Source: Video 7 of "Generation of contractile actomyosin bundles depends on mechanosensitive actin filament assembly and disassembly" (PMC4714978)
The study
The authors examine how contractile actin-myosin bundles (stress fibers) form in cultured human osteosarcoma (U2OS) cells, and how tension relates to actin dynamics at the focal adhesions that anchor them. Ventral stress fibers are contractile bundles anchored to a focal adhesion at each end.

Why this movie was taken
It is a control for experiments combining laser ablation with photobleaching. A U2OS cell co-expresses mCherry-actin (actin, shown red) and GFP-zyxin (focal adhesion marker, shown green); the colours are inferred from the labels. Single small panel, spinning disk confocal. Five captures 1 s apart precede ablation of one ventral stress fiber with a 405 nm laser (3 pulses of 200 ms). Ten captures 1 s apart follow; then the fiber region below the focal adhesion is bleached and imaging continues. The methods give 10 frames at 500 ms, then one every 10 s, for this type of experiment, so frame spacing is uneven. Total about 9 min; no printed clock or scale bar.

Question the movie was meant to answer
What happens to the focal adhesion, and to the actin signal in the bleached region, after the attached stress fiber is cut?

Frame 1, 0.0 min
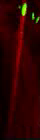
A ventral stress fiber pulls on the adhesion that anchors it: mCherry-actin forms one long, nearly straight bundle running into an elongated GFP-zyxin plaque aligned with the fiber's axis, as expected for an adhesion under directed load. A short stretch of actin signal also continues beyond the plaque's outer end, so some filaments may pass through or lie past the anchor. Only this anchor is in view; the bundle fades toward its other end, where no adhesion is visible. Two smaller adhesions nearby have no comparably thick bundle attached.

From other work, such fibers are antiparallel actin filaments crosslinked by α-actinin and shortened by myosin II. Integrins resist that pull through talin and vinculin, while zyxin, whose retention at adhesions depends on force, helps recruit VASP. Filaments can also elongate at adhesions, through formins and VASP, feeding new actin into the fiber's end. Myosin is unlabelled here and individual filaments are unresolved, so contractility and turnover are inferred.

Cutting the fiber should remove most of its pull on this plaque. Zyxin will then report whether the adhesion persists, and the bleached actin whether subunits return: from the adhesion end if filaments grow there, or throughout the bleached stretch if they exchange along the bundle. For now the fiber is continuous, with no cut or bleached gap, so this is the intact, presumably tensed baseline.

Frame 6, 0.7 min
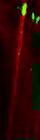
The fiber and its anchor hold steady: the bundle stays continuous and nearly straight, and the zyxin plaque keeps its length, alignment and position at the fiber's end. With no cut ends recoiling and no bleached gap, there is no sign yet that the fiber has been severed. These are probably the pre-ablation captures, taken 1 s apart, so the real time covered may be only a few seconds, not 0.7 min.

Stable geometry fits a mechanical balance, with myosin pull presumably matched by resistance at the adhesion, but it does not measure tension; recoil after a cut would be the more direct test. Nor does it mean the actin is static, because subunits can exchange without changing the bundle's shape.

Faint specks along the fiber come and go between frames, so they are no evidence of zyxin moving onto it, and the square patches beside it are compression, not new adhesions.

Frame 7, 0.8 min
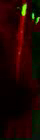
The laser has now hit the fiber well away from its anchor, probably severing it. The mCherry-actin bundle that ran on toward its far end now stops at a dark zone, and no distinct bundle is visible beyond it. This is probably the ablation rather than the later photobleach, which targets actin just below the adhesion, where the bundle is still bright.

The dark zone is much wider than the fiber and includes the surrounding cytoplasmic actin signal, so the pulses bleached mCherry as well as probably breaking filaments; its size does not measure recoil. The anchored stump's lower part has shifted slightly sideways, but its specks have barely moved toward the adhesion. That suggests release with little shortening so far, perhaps because crosslinks and attachments along the stump resist collapse.

The GFP-zyxin plaque remains bright, aligned and in place, so the adhesion has not disassembled. If tension has dropped, zyxin loss should follow later.

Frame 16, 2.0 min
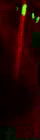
The cut fiber's anchored stump neither recoils nor collapses. Its visible end stays where it was just after the cut, and the slight sideways displacement of its lower part partly relaxes, leaving a nearly straight, tapering bundle. Crosslinks and attachments to the substrate or neighbouring actin probably hold it extended; in other cells, actomyosin crosslinks slow the retraction of severed fibers (PMC4559901). A quick recoil finished before the first post-cut image cannot be excluded, and bleaching around the cut hides the true severed ends, so an unmoved visible tip does not prove that no tension was released.

The dark zone does not refill with a bundle, so the fiber shows no sign of being rebuilt across the cut. Surrounding cytoplasmic actin also returns very little, so over these few seconds persistence of the dark zone cannot separate severing from bleaching.

The zyxin plaque keeps its alignment and position. It looks marginally slimmer and dimmer, losing roughly 15% of its signal since before the cut, but the neighbouring adhesions dim by a similar amount, so this may be photobleaching rather than force-dependent zyxin release. The actin below the plaque remains unbleached; these are probably the 1 s post-ablation captures, covering only seconds.

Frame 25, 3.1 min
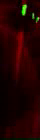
The stump's actin has now been photobleached just below the adhesion, giving a time zero for asking whether new subunits enter there. Between 2.3 and 2.6 min the mCherry-actin beside the plaque goes dark in one step, along with the surrounding cytoplasmic signal, while the rest of the bundle stays in place. That fits bleaching rather than a second cut, so the filaments are probably still there but invisible. The signal overlapping the plaque drops too, yet GFP-zyxin keeps its shape and position: the adhesion persists.

No bright actin emerges from the plaque, and the boundary of the remaining bundle does not move away from it. If these are the 500 ms captures, only seconds have passed, too few to judge assembly.

The stump's far end holds its position, as it has since the cut, so there is still no measurable shortening. The bleached cytoplasm around both laser-hit regions stays dark as well, which again fits a very short elapsed time and means darkness in the ablated zone is not by itself evidence that filaments were severed.

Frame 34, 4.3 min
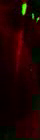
The anchor persists while the bleached stretch of fiber regains only a trace of actin. mCherry-actin along the stretch rises to roughly a tenth of its former contrast over the surroundings, barely visible, and no bright segment grows out of the GFP-zyxin plaque. The near edge of the remaining bundle stays put or sits marginally closer to the plaque, and the pattern of the bundle behind it does not shift. Filaments assembling at the adhesion and feeding into the fiber should instead push that bundle away.

The trace signal is spread along the stretch, so a little exchange or diffusing actin explains it as well as growth from one end. The test is still short: if the 500 ms captures run until about 4.2 min, only seconds to perhaps 15 s have passed since bleaching.

The stump dims along its length, chiefly from about 4.2 min, and its tapered tip fades back toward the adhesion. Because the body does not move and the tip recedes little once the overall dimming is allowed for, imaging photobleaching or filament loss at the tip explains this better than contraction. The plaque keeps its alignment and brightness, with at most a slight slimming, so substantial zyxin loss is not evident.

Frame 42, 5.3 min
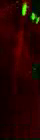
MCherry-actin is now clearly returning to the bleached stretch, without being fed visibly from the adhesion. From about 4.7 min a weak strand links the GFP-zyxin plaque to the remaining bundle, strengthening from 5.2 min, and the surrounding cytoplasm brightens too. The signal appears along the whole stretch rather than as a bright segment lengthening from the plaque, and neither the bundle's near edge nor the pattern behind it is displaced. That favours diffusing actin refilling the area plus some exchange along the surviving filaments, with little net assembly at the adhesion so far. If imaging has switched to 10 s intervals, this covers roughly a minute.

A faint strand also extends past the stump's tip into the ablated zone. This weakens my suggestion of filament loss there: bleached filaments may have persisted and regained label, though new assembly or compression could also explain it. The main stump meanwhile grows dimmer and more diffuse, consistent with bleaching or loosening.

The plaque stays aligned and bright, so it has outlasted the cut without evident disassembly. In the last frames all the adhesions brighten together, the plaque by about a quarter and both small neighbours by about twofold. A change shared by adhesions with and without the cut fiber points to focus or compression as readily as to zyxin recruitment, and it is too recent to be a trend.

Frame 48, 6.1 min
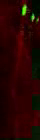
The actin signal keeps returning slowly along the bleached stretch. The weak mCherry-actin strand between the zyxin plaque and the remaining bundle persists and gains slight contrast, evenly along its length, with no bright segment lengthening out of the plaque. The bundle's near edge is blurrier, but the bundle's own pattern, including a short side branch, has not moved along the fiber, so there is no displacement yet to attribute to assembly. Subunit exchange along surviving filaments still fits best.

The stump narrows into a more even strand that, from about 5.9 min, can be followed further into the ablated zone, with a slight bend there. Either bleached filaments survived the laser and are regaining label, or actin is reassembling along the old path. A complete bridge is not resolved, so full severing is less certain than I first suggested.

The anchoring plaque stays aligned, but its end away from the fiber begins to draw in, leaving it about a sixth shorter by 6.1 min. The two smaller neighbours hold their roughly twofold brightening until about 5.7 min, then the outer one falls sharply by 5.9 min and the nearer one by 6.0 min. The plaque loses its own smaller gain over the same period, so a shared focus change may contribute. Whether the neighbours are disassembling is still unclear.

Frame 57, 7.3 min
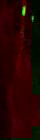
New actin is now probably entering the fiber from its anchored end. The older bundle moves bodily away from the adhesion: its pattern, including the side branch partway along, starts to shift by 6.3 min and by 7.3 min lies about two thirds of the plaque's original length farther out. Meanwhile mCherry-actin remains continuous between the zyxin plaque and the bundle, and the plaque's fiber-side end barely moves. Lengthening between a fixed anchor and displaced older actin is what filament assembly at the adhesion should produce. The near edge alone would mislead, because that part of the bundle also dims abruptly at about 6.3 min, but fading would not carry the side branch along. My preference for exchange without adhesion assembly now looks weaker, though stretching or sliding under pull from neighbouring actin remains possible.

Lost tension may permit this. In U2OS cells, tension is proposed to restrain filament elongation at adhesions through AMPK phosphorylation of VASP (PMC7109629); neither tension nor VASP is reported here. The faint strand across the ablated zone bows farther sideways, as slack filaments would if length were added behind them, though reassembly is not excluded.

The anchoring plaque persists but is now about a quarter shorter than at the start, mainly at the end away from the fiber, and has lost roughly 30% of its zyxin signal since 6.1 min. Of its neighbours, the outermost loses detectable zyxin after 6.3 min and the other stays narrower and dimmer. Zyxin-like specks appear on the fiber at 6.8–7.0 min and are gone by 7.3 min, so lasting recruitment is not established.

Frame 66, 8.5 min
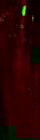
The older part of the severed fiber is pushed a little farther from its adhesion, then nearly stops, while it loosens and loses contrast. Its pattern and side branch end up most of a plaque length beyond their starting place, with most of the added distance covered by about 7.9 min. Assembly at the adhesion has therefore probably continued and then slowed. The bundle becomes broader and more diffuse, as expected if filaments disassemble or lose alignment without sustained tension, though photobleaching must contribute.

mCherry-actin joins the zyxin plaque to this bundle with little further gain, but because the older bundle has faded, the once-bleached stretch is now almost as bright as the part that was never bleached. Relative to the remaining fiber the refill is nearly complete, so old and newly labelled actin can no longer be told apart by brightness.

The bowed strand in the ablated zone shifts farther sideways and fades from about 7.8 min until it is barely distinguishable from the edge of the cytoplasmic signal, so no stable bridge has re-formed.

The plaque stays aligned and keeps its reduced length and zyxin signal. Residual pull or bound scaffold may retain it, but survival for minutes is a weak test: in HeLa cells relaxed with a Rho-kinase inhibitor, zyxin left adhesions with a time constant of 7–8 min (PMC3767655). The remaining neighbour loses most of its zyxin between 7.3 and 7.9 min and then stays faint, and specks near the fiber come and go.

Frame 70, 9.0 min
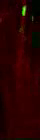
The released fiber has settled: its anchor still holds, and the once-bleached stretch is about as bright as the faded older bundle beyond it. The GFP-zyxin plaque keeps its alignment and its shortened length, so losing the fiber's far connection did not dismantle it within these minutes, although its zyxin signal is down by more than 40% from the start, part of which must be photobleaching. mCherry-actin directly below the plaque gains a little contrast by 8.6 min and then holds, while the displaced bundle makes no clear further advance. It remains most of a plaque length farther from the adhesion than before the fiber began to shift. That supports a period of assembly at the adhesion that has now slowed or stopped; a comparison with an uncut fiber would be needed to say that tension loss changed its rate.

A zyxin-like patch lies on the fiber about one plaque length below the adhesion, close to where the specks of 6.8–7.0 min appeared. It enlarges from 8.5 to 8.9 min and weakens at 9.0 min, so it lasts longer than a single-frame flicker. Zyxin gathers within seconds at strained or laser-damaged sites in other stress fibers (PMC11118565), but the patch's changing shape and faintness make compression equally plausible. The small neighbouring adhesion stays weak and fluctuates.

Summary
A ventral stress fiber is an actin-myosin bundle whose pull is resisted by adhesions at its ends; only one anchor is visible. Labels give 0–9.0 min, but real intervals are uneven. At first the bundle ran straight into an aligned zyxin plaque. By 0.8 min the laser had probably severed it far from the plaque. The visible stump did not measurably draw back (to 3.1 min), so crosslinks or side attachments probably held it. Between 2.3 and 2.6 min the actin below the plaque was bleached. It regained only a trace by 4.3 min, and a weak strand appeared along the whole stretch from about 4.7 min. From about 6.3 min the older bundle moved bodily away from the plaque, by about two thirds of a plaque length at 7.3 min and most of one by 8.5 min, then nearly stopped, while it became dim and diffuse. The plaque persisted throughout, but between about 5.7 and 6.4 min it became about a quarter shorter, mainly at the end away from the fiber.

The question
Largely answered for this cell. The adhesion outlasts the cut: the zyxin plaque stays aligned at 2.0, 4.3, 7.3 and 9.0 min, but shortens by about a quarter and ends with a little over half its initial zyxin signal, part of that through photobleaching. Minutes may be too short for full release: with Rho kinase inhibited in HeLa cells, zyxin left adhesions with a time constant of 7–8 min (PMC3767655). Bleached actin returns slowly and stays below its starting level, yet by the end matches the faded, never-bleached bundle. The first return was diffuse, with no displacement, which fits exchange along surviving filaments and diffusing actin. Later the bundle's pattern, with a side branch, shifts away while actin stays continuous up to the plaque. That supports filaments assembling at the adhesion and pushing older actin outward; uneven fading would not move the branch, though stretching or pulling by neighbouring actin could contribute. In U2OS cells, tension is proposed to restrain such elongation through AMPK and VASP (PMC7109629). Tension was not measured and no uncut fiber is shown, so an effect of tension on assembly rate is untested here.

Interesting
1. The severed fiber does not visibly shorten, and minutes later its older part moves outward instead. Side attachments or crosslinks may hold the stump while growth at the anchor adds length; the faint strand in the ablated zone bows sideways over the same period, as slack would. Confidence is moderate for outward movement, low for the cause of the bowing, and bleaching hides the true cut end. Tracking unbleached α-actinin or myosin, or measuring traction beneath the plaque, would test this.

2. The outermost neighbouring adhesion loses detectable zyxin after 6.3 min and the other loses most of its signal by 7.9 min, although the cut fiber's own plaque survives. Both first brightened about twofold at 5.3–5.7 min, when the plaque brightened too, so focus may add to the change. Small adhesions may simply turn over faster, or the cut may redistribute load through the local network. Confidence is moderate that they weaken, low that the cut causes it. Paxillin imaging in cut and mock-irradiated cells would separate zyxin release from disassembly.

3. A zyxin-like patch on the fiber, about one plaque length below the adhesion, enlarges from 8.5 to 8.9 min and then weakens, close to where brief specks appeared at 6.8–7.0 min. It could mark strained or laser-damaged filaments under repair, as in other stress fibers (PMC11118565). Confidence is low, since compression may create it. Uncompressed images, with bleaching but no cut as a comparison, would test it.

